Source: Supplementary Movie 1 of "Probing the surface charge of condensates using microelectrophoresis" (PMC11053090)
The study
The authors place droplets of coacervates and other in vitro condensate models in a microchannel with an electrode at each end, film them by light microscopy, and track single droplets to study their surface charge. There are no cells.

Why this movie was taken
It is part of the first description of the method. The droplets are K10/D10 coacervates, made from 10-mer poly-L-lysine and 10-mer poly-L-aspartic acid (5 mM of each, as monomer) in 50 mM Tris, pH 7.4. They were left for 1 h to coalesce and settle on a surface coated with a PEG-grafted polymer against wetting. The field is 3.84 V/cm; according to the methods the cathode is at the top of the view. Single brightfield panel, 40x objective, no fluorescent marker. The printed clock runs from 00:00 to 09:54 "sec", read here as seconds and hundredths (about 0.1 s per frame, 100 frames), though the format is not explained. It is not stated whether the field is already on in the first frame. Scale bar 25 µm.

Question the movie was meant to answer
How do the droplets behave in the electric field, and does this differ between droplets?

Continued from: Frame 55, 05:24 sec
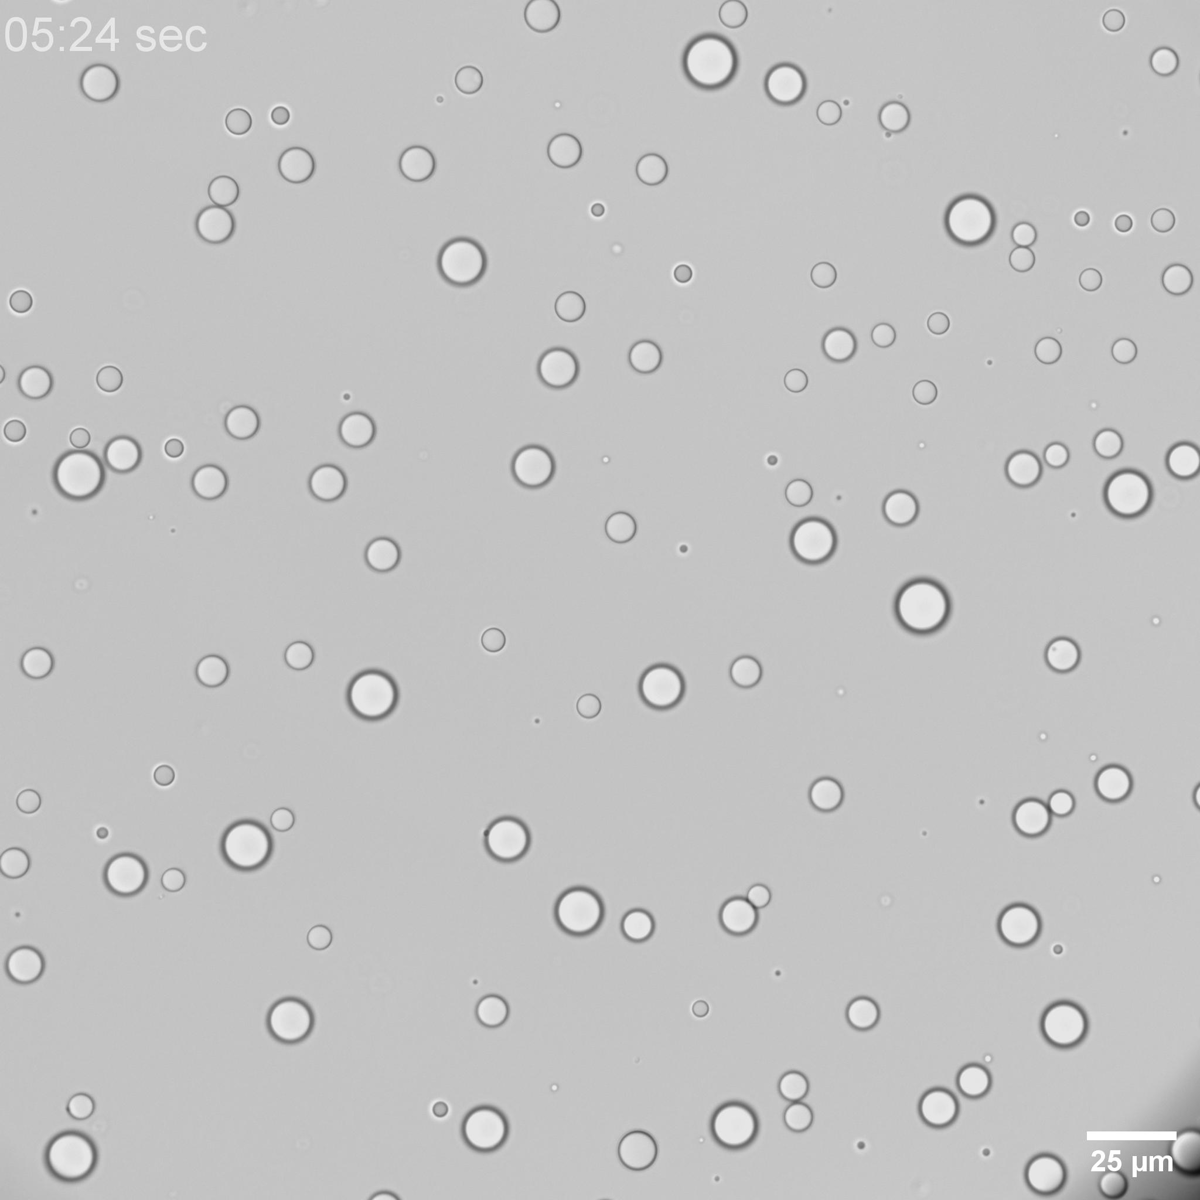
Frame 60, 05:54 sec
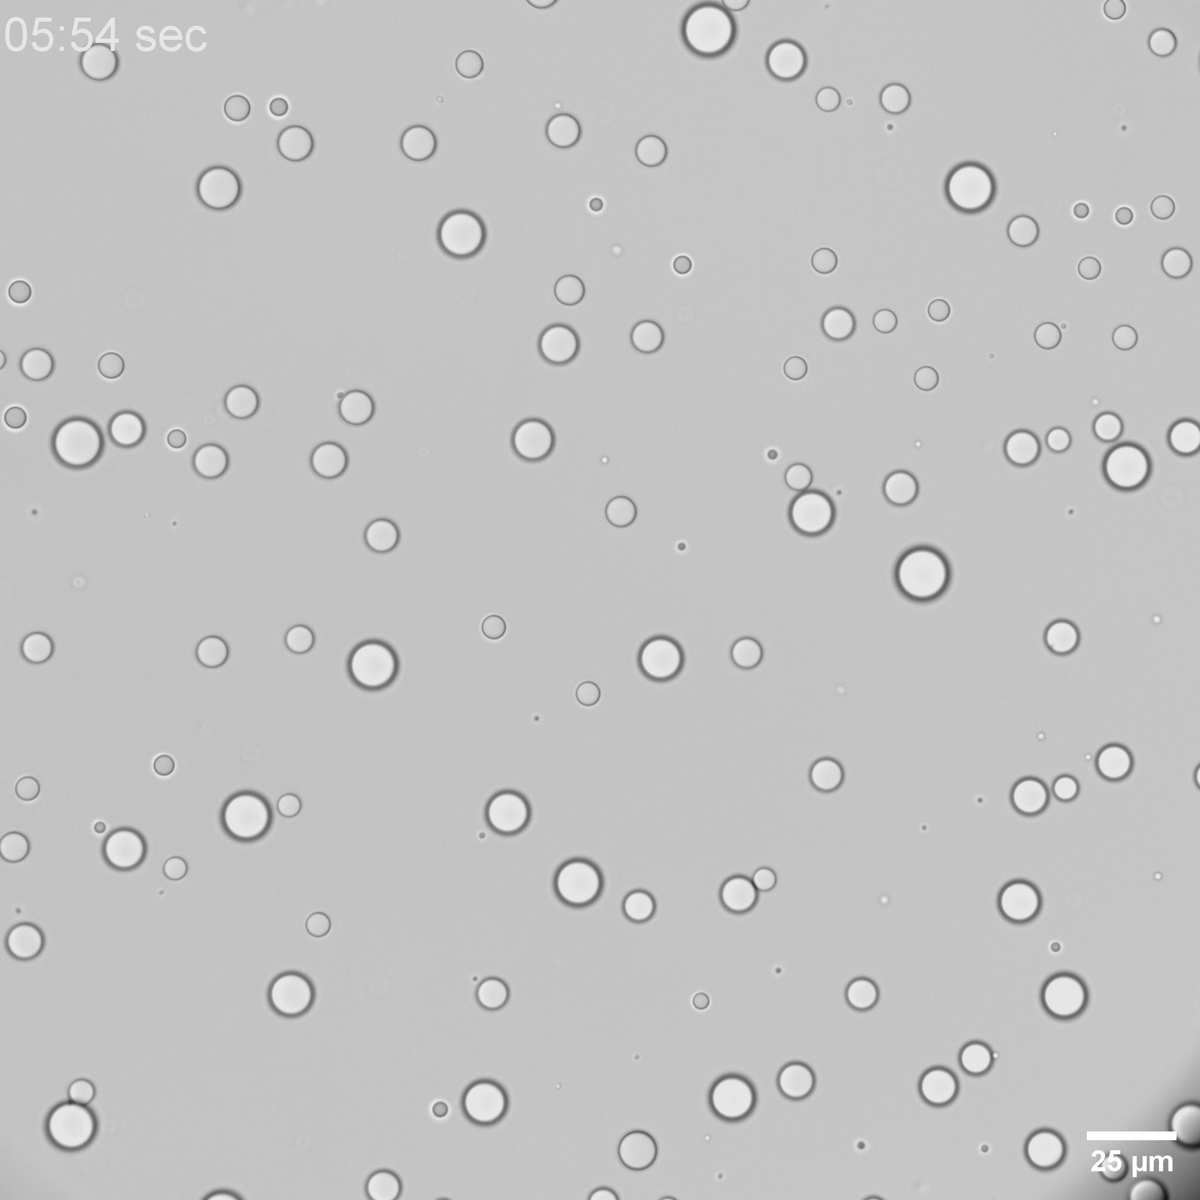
Coalescence now dominates this 0.5 s, and the direction of contact appears to help decide it. Three touching pairs lined up along the field become single round droplets, roughly conserving volume: two by about 05:36 to 05:42 (about 9 and 12 µm), another by 05:48 (about 10 µm). The larger of the first two shows both parents' outlines and the product's together at 05:36, while other moving droplets keep single outlines. With little sign of intermediate shapes, this suggests rounding takes only a fraction of the 0.1 s frame. A large droplet also apparently absorbs the small one ahead.

Off-axis neighbours instead slide around faster droplets, and two separate unfused, one after about 1.7 s in contact. The three aligned pairs fused after only about 0.3–0.8 s, so contact time alone does not set the outcome. Axial pressing probably squeezes the buffer film thin, while sliding may keep renewing it. Field-induced dipoles are another possibility: in other coacervates, under stronger alternating fields, they attract aligned droplets and repel side-by-side ones (PMC9372540).

Migration is otherwise unchanged: the largest advance about 9 µm (18 µm/s), 7 µm droplets about 4 µm, and specks under 1 µm. Both immobile droplets remain fixed.

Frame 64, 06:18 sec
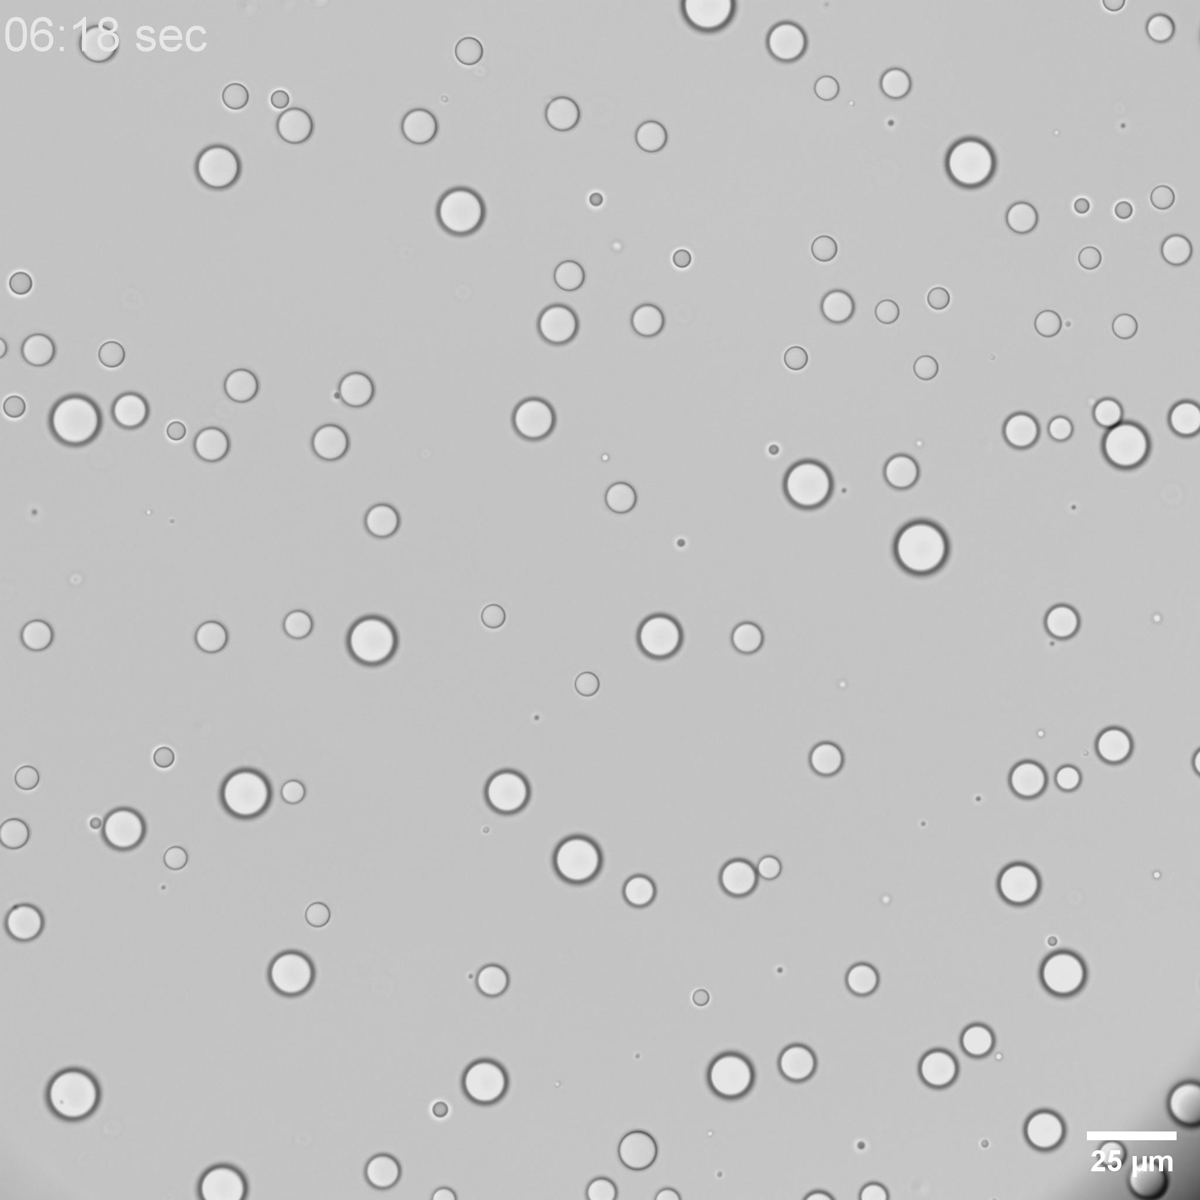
Coalescence again favours pairs aligned with the field. Two large droplets, each pressing a small one almost directly ahead, absorb it: one by 06:00, the other by 06:18 after at least 0.3 s in apparent contact, a delay that fits slow drainage of the buffer film. Both products are round, roughly 13–14 µm across and about volume-conserving. The first carries a pale dot, possibly buffer trapped at fusion or a speck at another height, and moves on at about 18 µm/s.

Glancing neighbours do the opposite. One touching pair separates unfused, and several small droplets drift sideways as faster ones draw alongside, some across a visible gap. Flow around the larger droplet probably moves them without contact. Another large droplet has just reached a small one ahead and remains distinct.

Migration is unchanged: the largest advance about 7 µm (17–18 µm/s), 7 µm droplets about 3.4 µm, and specks roughly 0–1 µm. Both immobile droplets stay fixed.

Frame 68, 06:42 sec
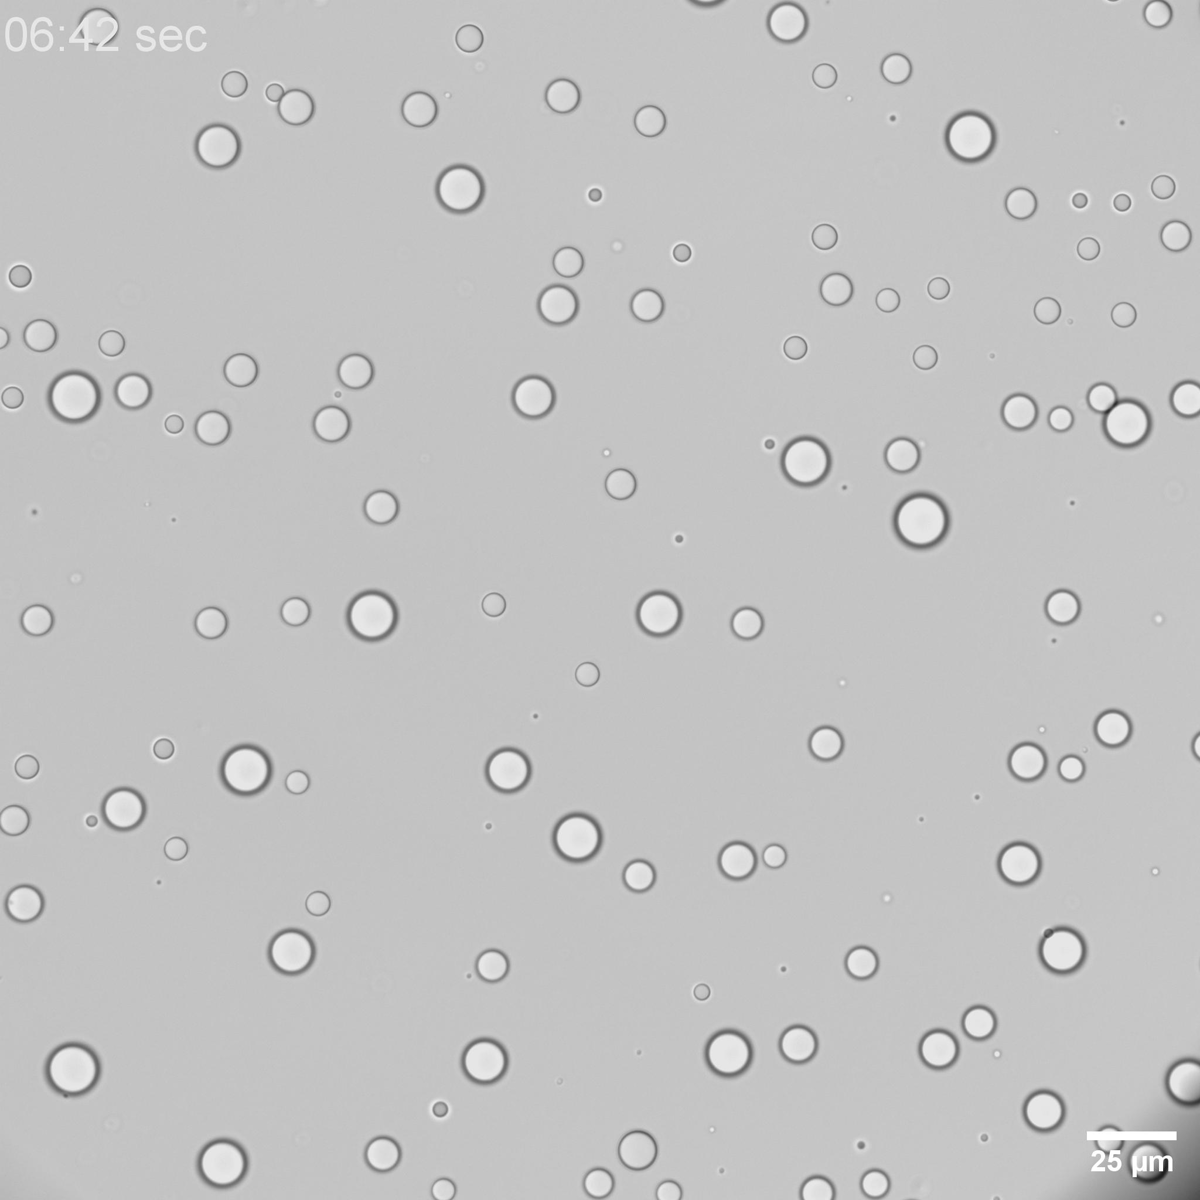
No fusion is evident in this 0.4 s; glancing encounters dominate instead. The large droplet that had just reached a small one ahead stays in contact without merging, and the pair pivots as the small droplet slides toward its flank. The small one advances about 4 µm while similar-sized neighbours make about 3 µm, so it is probably being pushed forward as well as aside. Contact lasting about 0.4 s does not guarantee fusion: sliding may keep renewing the buffer film, so alignment probably matters along with duration. Two other small droplets shift sideways and open a gap from the faster droplets beside them.

The pale dot in the earlier fusion product now lies at its trailing rim, having moved only about 2 µm while the droplet moved 7 µm. This favours a slow speck at another height over buffer trapped at fusion.

Migration is unchanged: the largest droplets make 17–18 µm/s and 7 µm droplets about 7–8 µm/s, while both pinned droplets stay fixed.

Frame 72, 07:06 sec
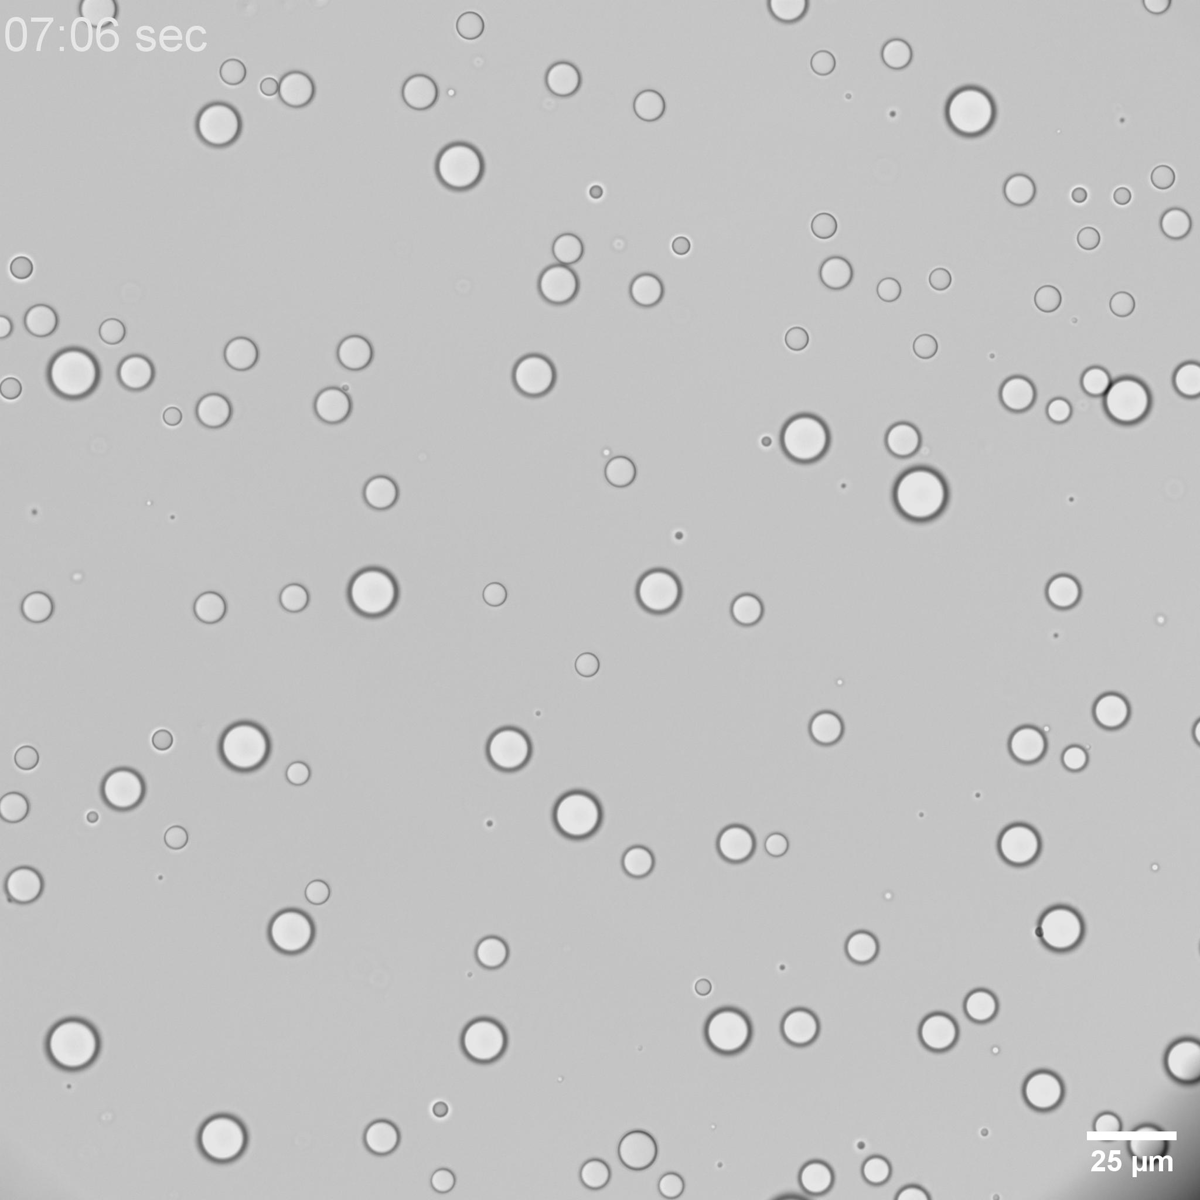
No fusion is evident over this 0.4 s; flow around the fast droplets and incomplete contact continue to keep neighbours separate. The large droplet and the small one on its flank still touch, but the small one has slid another 1–2 µm outward, so prolonged contact still has not led to coalescence. A smaller pair near the cathode side also slips past unfused.

Specks show the same behaviour. One follows the rim of a large droplet from front to side, moving outward about 2 µm, and another is displaced similarly by a smaller droplet. These specks probably share the droplets' height and are carried around them, or slide along the interface, rather than being absorbed. The pale-dot speck, by contrast, is now clear behind its droplet, confirming it was never trapped buffer.

Two droplets nearly aligned with the field have just come into contact, a favourable geometry for film drainage. Migration remains size-graded: the largest move at 17–19 µm/s, 7 µm droplets at about 8 µm/s. Both pinned droplets stay fixed.

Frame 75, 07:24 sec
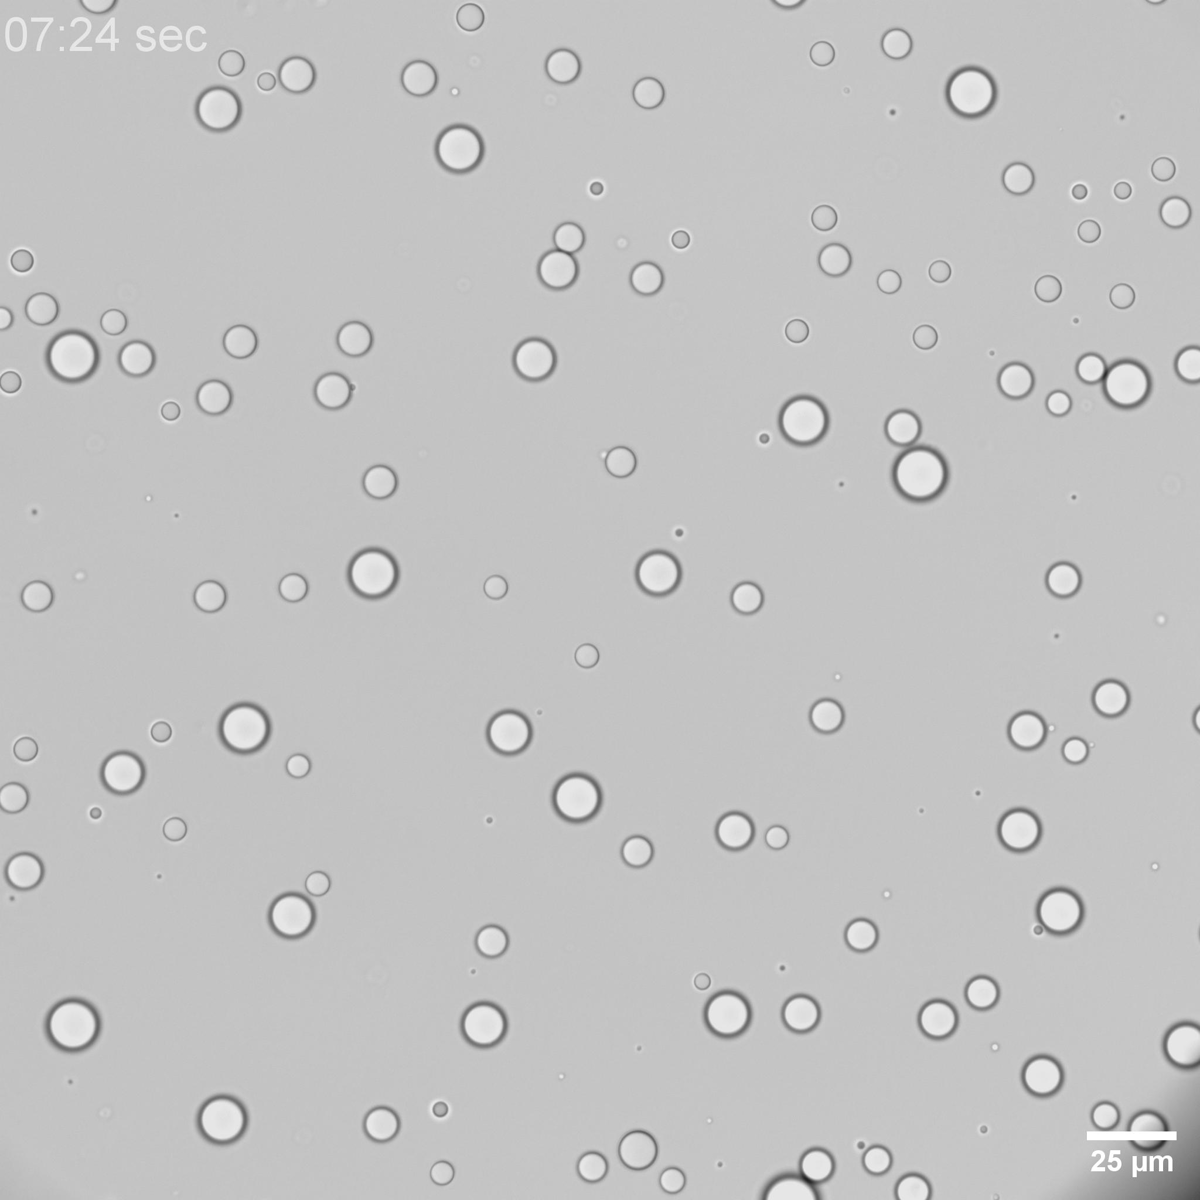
The droplets pass or press on one another without fusing in this 0.3 s, so the buffer films between them keep outlasting most encounters. The small droplet on a large one's flank has slid about 1.4 µm farther out and may be starting to separate, although it still advances about 3.7 µm, slightly ahead of most droplets its size. The pair nearly aligned with the field has closed up and stays distinct while its sideways offset grows slightly, so favourable alignment does not bring immediate fusion. Elsewhere, the largest droplet has nearly reached the smaller one ahead of it.

The speck carried around a large droplet's rim is now left behind it, intact. The speck beside a smaller droplet likewise moves from front to side, about 1.7 µm outward. Contact with a rim therefore need not lead to absorption; a surviving buffer film, or a speck of different material, could explain this.

Migration is unchanged: the largest droplets make 17–18 µm/s, those about 7 µm across 7–9 µm/s, and both pinned droplets stay fixed.

